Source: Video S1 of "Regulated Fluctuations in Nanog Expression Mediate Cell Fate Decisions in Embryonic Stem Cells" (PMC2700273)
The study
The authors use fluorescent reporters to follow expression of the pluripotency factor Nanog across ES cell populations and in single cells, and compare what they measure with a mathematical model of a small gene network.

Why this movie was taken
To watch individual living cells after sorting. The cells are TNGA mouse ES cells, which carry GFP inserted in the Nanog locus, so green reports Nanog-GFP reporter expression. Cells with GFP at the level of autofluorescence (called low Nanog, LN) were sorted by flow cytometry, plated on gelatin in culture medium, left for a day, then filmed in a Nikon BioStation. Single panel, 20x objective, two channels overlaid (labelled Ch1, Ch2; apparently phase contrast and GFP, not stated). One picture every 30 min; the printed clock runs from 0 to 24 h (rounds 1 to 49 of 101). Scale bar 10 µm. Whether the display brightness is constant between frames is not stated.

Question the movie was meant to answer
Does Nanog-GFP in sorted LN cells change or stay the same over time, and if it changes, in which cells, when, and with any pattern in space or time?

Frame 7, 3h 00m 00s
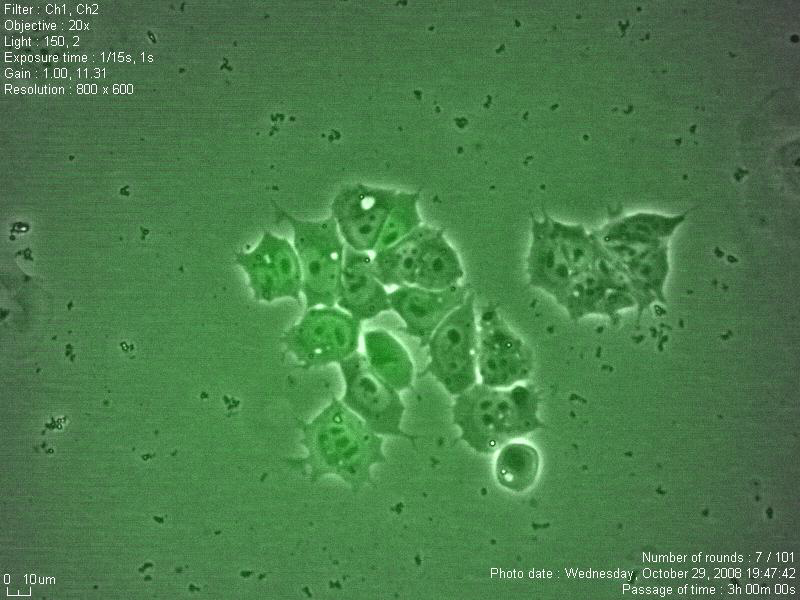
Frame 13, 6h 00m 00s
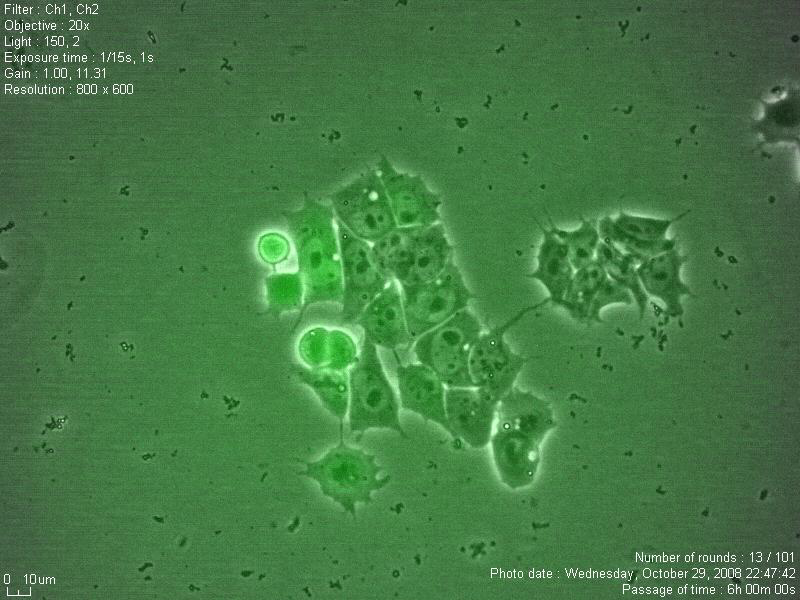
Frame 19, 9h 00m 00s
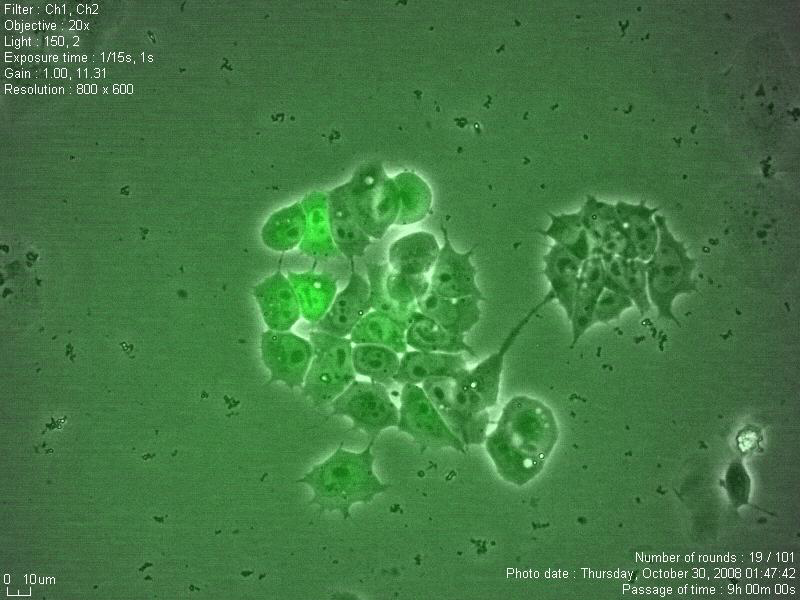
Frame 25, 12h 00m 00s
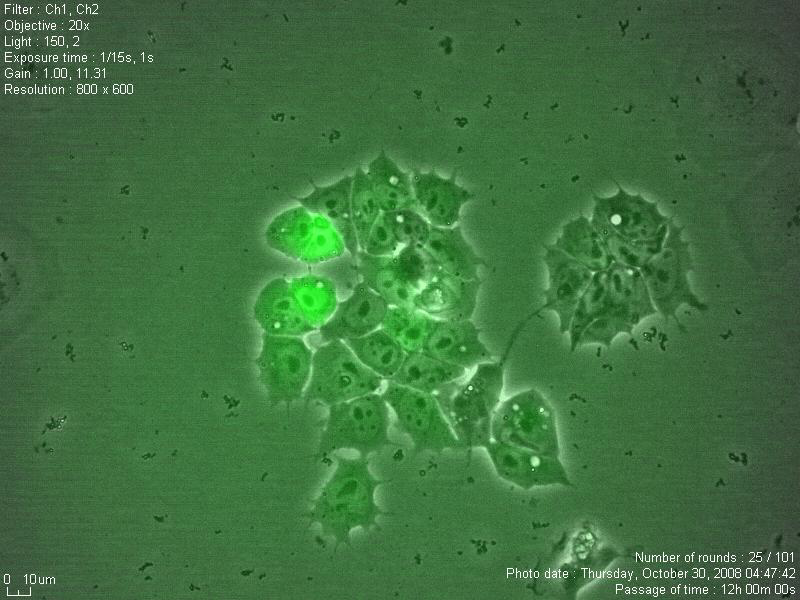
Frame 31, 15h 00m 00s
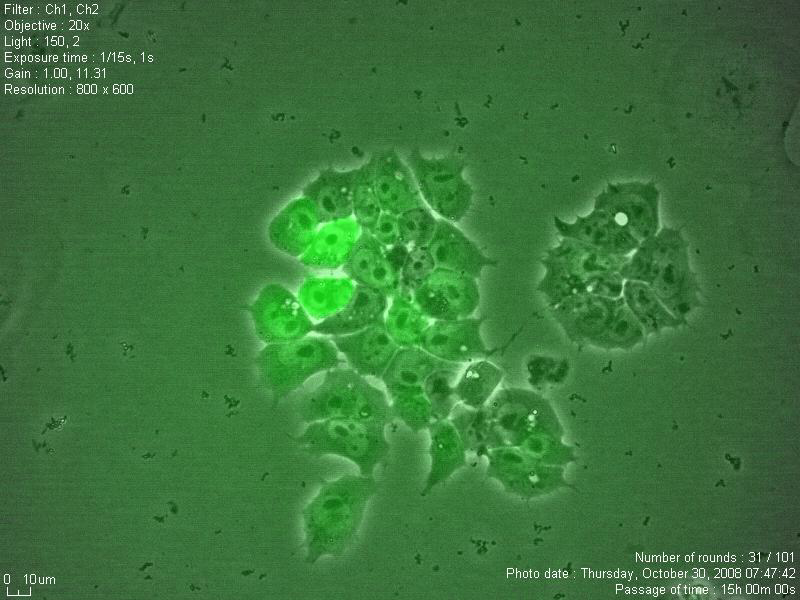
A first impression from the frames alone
Thin threads span the gap between flank sisters while their reporter levels rise. The close-ups show a thread between the outer pair just after its division at 6 h, and fine threads crossing the gap at about 8.5-12 h on the outer side and near the bright pair. They are not clear at 13 h, close to when the bright pair levels off. The notes treat the pairs as separated. Later work on mouse ES cells reports daughters staying joined by cytoplasmic bridges, with abscission linked to exit from naive pluripotency. If these are open bridges, exchange of GFP or Nanog regulators could help equalise sisters, so their joint rise would not need independent inherited locus states. Retraction fibres are an ordinary alternative, and the match in timing could be chance.

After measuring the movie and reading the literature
Dividing stem cells stay tethered for hours
After dividing, seven pairs of mouse stem cells in one movie were seen joined by a thin thread, for 4.5 hours or more in the two best-followed pairs, probably a leftover division bridge, but nothing shows that the thread makes the two cells' Nanog reporter rise or match.

The tests that would settle the idea, labelling the threads, bleaching one sister or cutting the bridge, cannot be done on this movie. Whether the threads are open is therefore untested.

What is seen is clear. Three neighbouring cells on the left flank divide and their daughters move apart, opening a strip of bare dish. Three thin threads cross it: between the outer daughters, between the two that become brightest, and between a dark pair the first reader missed. All three stand out from shifted control lines. Over the movie a thread was seen in 7 of 8 filmed sister pairs that left a visible gap, three measured and four by eye; one was unclear and at least five further pairs left no clear gap. Plain threads also join cells not seen to divide. The beaded ones are best read as midbody bridges awaiting abscission; this is inferred, since nothing was stained, and my bead-contrast index failed to separate the two kinds, only bead position did.

The proposed consequence is not shown. Reporter rises in only one of the three measured bridged pairs: outer sisters do not rise and dark ones stay low. The bright mother was rising before any bridge existed. The bright sisters then rose equally while joined, which a bridge could explain, but they were already alike in the first good frame (98 and 106). Sisters differed by 0-14 units and non-sisters by 13-103, as splitting one cytoplasm predicts. The outer sisters, though joined, drifted from 0 to 14 apart and back to 5, within or near scatter. Inheritance is the simpler account; exchange is not excluded.

The suggested match between thread loss and levelling of GFP fails. The upper bright cell is mostly at the top of the display scale from frame 22 and the lower partly so, and a bead remains in the gap to about frame 32, though it may be a remnant.

Video S2 gave no clear sister bridge, but sisters there seldom left a gap. The source text does not mention bridges. Figure 5A includes a frame with threads, at 8 h, without marking them. Slow abscission and GFP exchange between sister mouse ES cells were published in 2020, and similarity of Nanog-GFP sisters in 2018. The structure is probably real and already known. What is left is a descriptive example in low-Nanog-sorted cells, and an untested question of whether bridge lifetime depends on Nanog level.

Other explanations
1. Retraction fibres. For: plain threads exist between cells not seen to divide (inter-colony cable, about frames 10-30; S2 frames 16-22). Against: flank threads join sisters and have their strongest dip at 0.33-0.62 of the length (7 traces) against 0.03 and 0.66-0.91 (8 non-sister traces, some poorly traced). Probability 0.08.
2. Open bridge averaging GFP or Nanog regulators. For: exchange through ES bridges is shown by bleaching elsewhere, and the bright sisters rise by equal amounts while joined (+23 and +22, frames 18-22), which a bridge would also give. Against: the bright pair has little difference to remove; the outer pair's difference widened from 0 to 14 while joined and was 5 at frame 22, close to measurement scatter. Not excluded. Probability that it matters here 0.08.
3. Shared inheritance from the mother. For: similarity from birth, and the mother's earlier rise. Against: inheritance and open bridge cannot be told apart without cutting or bleaching, and n is 3 pairs. Probability 0.8 as the main cause.
4. Thread loss matches levelling off. Against: bead persists and signal is clipped. Probability 0.03.

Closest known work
PMC7594744 (Chaigne et al. 2020), opened: nearest. Same: sister mouse ES cells stay joined by midbody bridges for hours, exchange cytoplasmic GFP, and share REX1 timing; also seen from serum/LIF. Differs: exit from naive pluripotency with tubulin and midbody markers; here unlabelled threads in low-Nanog-sorted cells, some regaining Nanog-GFP. Left as new: only that setting, as description.
PMC5833898 (Nakamura et al. 2018), opened: Nanog-GFP sisters more alike than non-sisters in maintenance medium; the passages read do not examine bridges.
PMC3102083 (zebrafish epiblast bridges): search result only.

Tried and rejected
Drift and repeated frames: excluded. Threads as noise: excluded for 3 pairs. Bead-to-thread ratio: does not discriminate. Convergence of sisters while bridged: none. Bridge loss against plateau: void because of clipping. Bridges in Video S2: none clear. Remaining Video S1 divisions checked for counterexamples: one unclear, at least five unscorable. Searches for Nanog reporter with bridges gave only Chaigne et al. as directly relevant.

